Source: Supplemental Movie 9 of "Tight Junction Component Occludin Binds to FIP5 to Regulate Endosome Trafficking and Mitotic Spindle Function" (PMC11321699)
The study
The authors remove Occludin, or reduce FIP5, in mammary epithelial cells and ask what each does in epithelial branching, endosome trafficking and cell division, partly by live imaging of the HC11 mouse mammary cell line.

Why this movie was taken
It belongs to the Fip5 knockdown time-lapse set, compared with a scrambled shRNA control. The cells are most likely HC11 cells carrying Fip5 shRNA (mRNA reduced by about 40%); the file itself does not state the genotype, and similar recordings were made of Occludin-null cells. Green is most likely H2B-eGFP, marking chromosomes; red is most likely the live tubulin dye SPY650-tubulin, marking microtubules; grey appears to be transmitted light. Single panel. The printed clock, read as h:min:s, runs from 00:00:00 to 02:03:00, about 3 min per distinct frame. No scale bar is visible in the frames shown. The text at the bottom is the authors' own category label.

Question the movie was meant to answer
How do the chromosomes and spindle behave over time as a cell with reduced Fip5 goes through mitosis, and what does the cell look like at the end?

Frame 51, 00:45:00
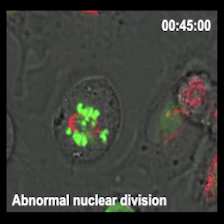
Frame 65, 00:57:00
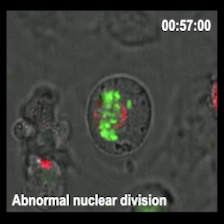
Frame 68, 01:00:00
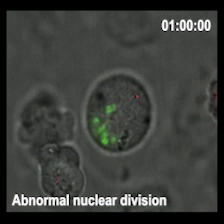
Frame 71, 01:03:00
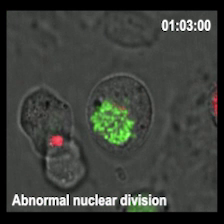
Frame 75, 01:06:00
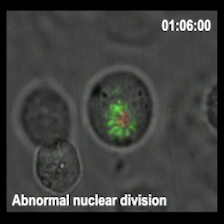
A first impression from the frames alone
Chromosome bodies become thinner, dimmer and more numerous between 00:57 and 01:18: possible sister-chromatid separation without poleward segregation. Seen: at 00:45-00:57 H2B-eGFP bodies are thick, bright and few enough to pick out. At 01:03-01:30 they are narrow rods, dimmer and apparently more numerous, scattered widely by 01:18. Known: separase activation or cohesion fatigue turns paired sisters into single chromatids, thinner and with about half the signal. Inference: sisters may have come apart between about 01:00 and 01:18, so the scatter could be a hidden loss of cohesion or an anaphase onset with no productive poles, rather than late prometaphase. The earlier notes considered cohesion fatigue only from the lack of a tight plate, not from body width and number. Alternatives: saturation in the earlier frames, different focus after the field shift at 00:57, or better-resolved individual chromosomes once the mass loosened.

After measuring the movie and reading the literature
Fainter, looser chromosomes do not prove early separation
In one dividing cell, probably with reduced Fip5, chromosomes loosen from their plate and look fainter and more numerous for about half an hour, but a shifting focus and a spread-out set of still-paired chromosomes would give the same picture, so the movie cannot show that the pairs came apart early.

The decisive tests come first: kinetochore pairing, a separase sensor and raw z-stacks. None is available here. The test that could be run, body width with body count, does not discriminate: 20-40 simulated paired chromosomes and 30-60 single chromatids give overlapping values. The movie therefore cannot tell whether sisters separated.

What is seen is one cell. It forms an imperfect plate with a two-sided spindle at 0:48-0:57. The mass then broadens, small rods fill much of the cell by 1:18, and at 1:27-1:45 the cell elongates and furrows. One daughter receives nearly all chromatin.

The dimming and the rise in resolved bodies are real in the pixels. The H2B 95th percentile falls from 181-186 to 102-112 and returns to 184 by 1:33; maxima rise from 11-17 to as many as 31 and fall again. Thinning is weak, with overlapping medians (5.0-6.4 px before, 4.9-5.9 px after).

Optical change coincides with the event. Field and focus shift at 0:57, and 1:00 and 1:06-1:15 are off-plane. At 0:42, before any claimed separation, an off-plane frame is just as dim and recovers in 3 min. The disc at 1:03 and radial rods at 1:06 and 1:21 suggest an end-on plate or collapsed spindle (inference).

Some measurements go against this reading. The cell edge is sharp at 1:18, so the scatter is not focus alone. The first, narrower simulation matched 1:18 to single bodies. Some isolated bodies at 1:24-1:27 are small and dim, while one at 1:18 matches the loose body at 0:57. Raising gain did not thicken bodies, so saturation by itself is not the cause. Reversal is weak evidence because chromosomes re-cluster.

Timing makes separase-driven anaphase at 1:00-1:18 unlikely, as elongation starts near 1:27. Cohesion fatigue is possible but reported after much longer arrest.

None of 5 other movies shows the transition; resolved rods without it occur in 3. The paper calls this abnormal nuclear division, about 1 of 36 cells. Figure 6F skips the scattered interval, and Figure S6 has no cohesion or live-mitosis data.

Verdict: fainter and better resolved, yes; clearly thinner, no; separated sisters, untested. Most likely a change of view on a loosened set of paired chromosomes (about 60%). Any role of Fip5 is untested.

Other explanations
1. Early loss of cohesion (cohesion fatigue), about 20%. For: plate, then scatter, then lost in-plane spindle; small bodies at 1:18-1:27; dispersal from the plate with spindle rotation is described. Against: scattering there took 164 +/- 50 min (HeLa) and 362 +/- 62 min (RPE1) after nuclear envelope breakdown with CENP-E inhibitor, roughly 40 min here; that comparison assumes normal cohesion. Untested: no kinetochore marker.
2. Spindle collapse or light damage scattering paired chromosomes, about 15% as the main cause; overlaps with the best explanation. For: red falls from above 10,000 to 80-3,000 while the later midbody is visible. Against: low red may be focus. Untested.
3. Separase-driven anaphase without working poles at 1:00-1:18, about 5%. Against: elongation starts about 1:27-1:30 and furrowing about 1:39-1:45, against a midzone bundle within about 6-9 min of anaphase in shScrb. Anaphase near 1:27-1:33 fits better but is after the claimed window.
4. Bleaching: rejected, brightness recovers.
5. Display saturation alone: not supported (gain test).

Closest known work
Nearest opened: PMC3149067 (passages). Same: chromosomes leave an aligned plate and scatter, with later spindle defects and rotation. Differs: long imposed arrest, and single chromatids shown by centromere staining. Left as new: only that one probable shFip5 cell shows a similar-looking loosening soon after plate formation, cause untested.
PMC11321699 (source, opened): same cell, labelled abnormal nuclear division, no cohesion test.
PMC5732777 (opened passages): PARP inhibitors cause misalignment and chromatid scattering in HeLa H2B cells; different cause.
PMC6163544 (opened passages): Kinesin-2 depletion delays prophase; cites RAB5 loss impairing kinetochore maturation and segregation; endosome link only.
PMC6168270 (abstract only): separation seen only after over 80% of cohesin is lost.
Searches returned no paper linking FIP5 to cohesion; this is a limited search.

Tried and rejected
Width plus count as a test of sister state: rejected. A first simulation with 20 paired bodies seemed to separate the cases, but 30-40 paired bodies and sharper optics removed the separation. Real metaphase-to-anaphase control (Movies 1 and 8): inconclusive at half-size scale, so no measured positive control exists. Gain and clipping: up to 3x changed median width by at most about 0.8 px, never wider; counts rose from 21 to 29 and 18 to 30 in two frames at 3x; a 1 px blur widened by about 1.1-1.4 px at normal gain and lowered counts. Fused plates gave few ridges (19 at 0:51). Integrated signal per body: unreliable in one plane with early saturation. Cell diameter: not measured.

